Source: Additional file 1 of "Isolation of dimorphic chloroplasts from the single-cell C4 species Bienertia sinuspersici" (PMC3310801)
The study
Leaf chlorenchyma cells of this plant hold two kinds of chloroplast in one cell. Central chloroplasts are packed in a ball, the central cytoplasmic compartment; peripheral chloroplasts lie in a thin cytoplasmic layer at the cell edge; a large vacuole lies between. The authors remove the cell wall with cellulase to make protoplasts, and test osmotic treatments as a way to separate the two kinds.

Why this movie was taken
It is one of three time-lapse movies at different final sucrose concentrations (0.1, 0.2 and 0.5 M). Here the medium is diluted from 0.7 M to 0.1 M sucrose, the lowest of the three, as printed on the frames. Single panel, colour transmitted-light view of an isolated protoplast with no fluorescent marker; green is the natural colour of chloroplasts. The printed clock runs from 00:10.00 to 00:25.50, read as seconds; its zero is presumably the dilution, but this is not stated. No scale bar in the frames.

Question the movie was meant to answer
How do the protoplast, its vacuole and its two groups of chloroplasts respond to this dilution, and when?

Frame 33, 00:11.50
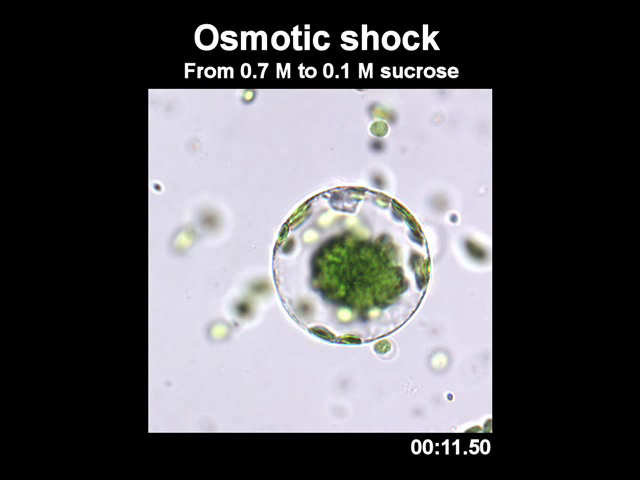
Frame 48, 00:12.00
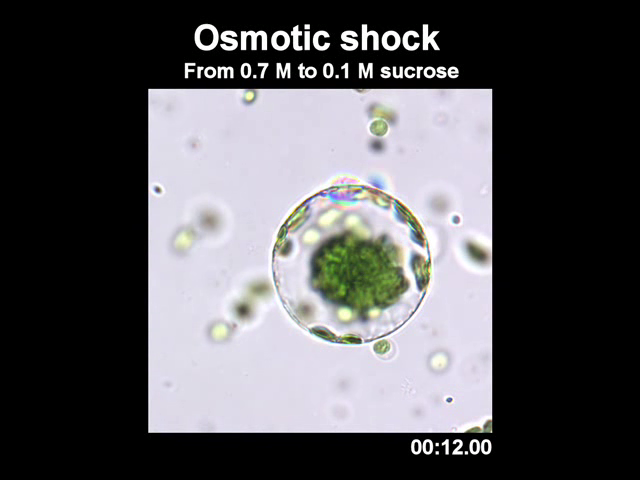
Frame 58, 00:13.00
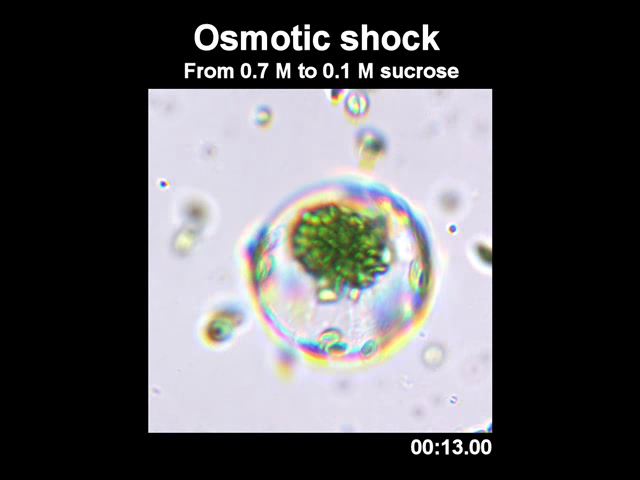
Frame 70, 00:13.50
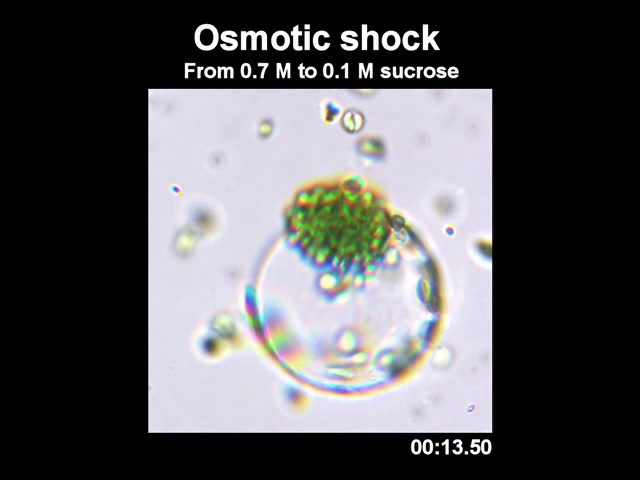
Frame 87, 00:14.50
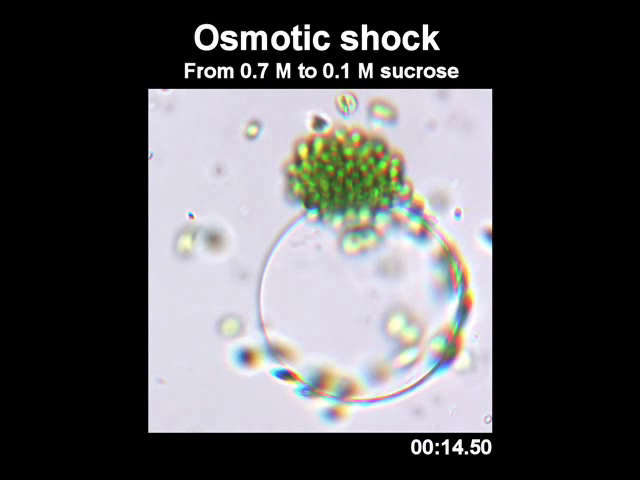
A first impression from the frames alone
Large enlargement follows failure of the outer layer instead of preceding it. Seen: the diameter hardly changes up to and including the first dome (under about 1%). Once the outer cytoplasm has parted, the outline widens by about 15% within roughly a second, and the vacuole stays round. Established: lipid membranes tolerate only a few percent of area strain, and in some plant cells the tonoplast passes water far faster than the plasma membrane. Inference: the plasma membrane may have been both the slow water barrier and the mechanical limit. Tearing it would expose a very permeable vacuole that then swells quickly. Late arrival of dilute medium, or flattening of the freed vacuole, could give the same sequence.

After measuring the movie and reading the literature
Cell balloons after its outer layer opens
In both of the two filmed plant cells that burst in dilute medium, the outline grew only slightly (about 1% and 3%) until the outer layer bulged and opened, and then the part around the central vacuole widened by about a third within seconds before shrinking a little or a lot.

First, what could not be tested: no dye times the arrival of dilute medium, no membrane is labelled, there is no 3D view, and the first ten seconds are missing. The cause is therefore inferred.

What is seen is clear. In both of the two filmed cells that lyse (2 of 2), the outline grows little until the outer layer bulges and opens, and then widens fast. At 0.1 M the radius is about 77 pixels from 10 to 11.5 s and 0.9% larger at 12.0 s, when a dome appears. At 12.5 s the chloroplast-bearing rim has a gap and the radius is up 4-5%; it reaches +11-13%, +19%, +26% and about +33% by 14.5 s. The first reader's 15% was an underestimate. Dome before enlargement is shown. Gap before enlargement is not, because gap and first rise share one picture, and a 0.8% rise precedes the dome. Later the vacuole shrinks, though late fits are unstable.

The 0.2 M cell is the useful comparison. It swelled 3.4% over ten seconds while intact, so dilute medium had arrived. After its rim parted near 22 s the rate was about 14 times higher (22-24 s, same arc). Its peak of +42% includes some focus error; it ends near +30%. The 0.5 M cell rose 0.8% and then shrank as a vesicle emerged, without lysis.

I favour, at about 45%, loss of a slow outer barrier that lets the vacuole swell on spare tonoplast. Against this, the apparent permeabilities after opening differ about threefold between the two cells, and the tonoplast wrapped round the chloroplast ball supplies less than half of the radius gained. A steepening medium gradient remains the main rival, especially at 0.1 M. Flattening alone needs about half the thickness and 15-22% more membrane. An unbroken, sliding plasma membrane is not excluded. The claim that the plasma membrane fails at a few percent strain is unsupported, since resting size was not filmed.

The paper already states that vacuoles swell on after lysis. Its scheme puts swelling first (Fig 1), and Fig 3A skips the decisive second. It plots no size or rate. PMC5024706, opened, models isolated vacuoles only. What remains new is a quantitative one: sizes for two cells and a rate change for one. It is a modest addition to a partly reported event, with an unproven mechanism. Dye in the diluting medium plus two membrane markers would decide it.

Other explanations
A. Late or steepening arrival of dilute medium. About 30% as main cause at 0.1 M; about 20% as the full account of both cells. For: mixing unrecorded; the 0.1 M outline is nearly flat for 1.5 s. Against: the 0.2 M cell was already swelling for 10 s and its jump coincides with rim opening. At the 0.2 M intact rate scaled to the larger gradient, only about 0.4 px would be expected at 0.1 M in 1.5 s; 0.2-0.3 px is seen, so the flat stretch is less telling than it looks (inference, same-scale assumption). Free chloroplasts are no test: one grew in green area (206 to 271 px to 12.0 s), a neighbour did not.

B. Flattening of the soft freed vacuole at constant volume, about 12%. For: no 3D view, focus shifts; focus alone alters radius by 4-5% at 0.2 M. Against: thickness must fall to 0.57 (+33%) or 0.50 (+41%), and area still rise 15-22%; later shrinkage is not predicted.

C. Fitting artefact, under 3%. Visible by eye and rising in five consecutive pictures.

D. Plasma membrane slid or blebbed but stayed whole, about 15-20%. The thin line in the gap could be both membranes. Not excluded.

E. Ordinary swelling opens the layer, with no change of barrier. The 0.8% and 3.4% rises before opening fit swelling as the trigger. A constant rate is excluded at 0.2 M, but a changing gradient is not; this overlaps A.

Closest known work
Nearest: PMC3310801 (source, opened). Same cells; reports that vacuoles go on swelling after lysis. Left as new: the measured sizes, the size at opening, and the roughly 14-fold rate change at opening in one 0.2 M cell.
PMC5024706 (opened, passages): beet vacuoles in hypo-osmotic steps, modelled with water and solute permeability. Same in treating the tonoplast as setting vacuole swelling; differs in having only isolated vacuoles.
PMC2830944 (opened, passages): grape vacuoles released by osmotic lysis of protoplasts; no time course.
PMC5000627 (opened, passages): aquaporin review; returned passages do not compare the two membranes' permeability.
PMC1190192, PMC4197780, PMC3830494 (search abstracts only): tonoplast architecture; swell-burst of giant vesicles; pollen plasmalemma permeability 1.32e-3 cm/s.
From memory, not opened: tobacco work with tonoplast far more water-permeable than plasma membrane.

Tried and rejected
First circle fits used a wrong starting centre. Vacuole fits after 15 s were unstable; only the 17-21 s left-arc trend is quoted, and it disagrees with earlier and later fits. First 0.5 M fit failed, repeated in a check. Debris tracking and edge contrast as arrival markers: no clear flow step, contrast flat through 12.0 s and darker at 12.5 s, blobs poorly isolated, inconclusive. Free-chloroplast size: two chloroplasts disagree. Bare-rim fraction works to 12.5 s, then is confounded by focus and the chloroplast ball. Literature searches for a direct plasma-membrane/tonoplast comparison gave none that could be opened.

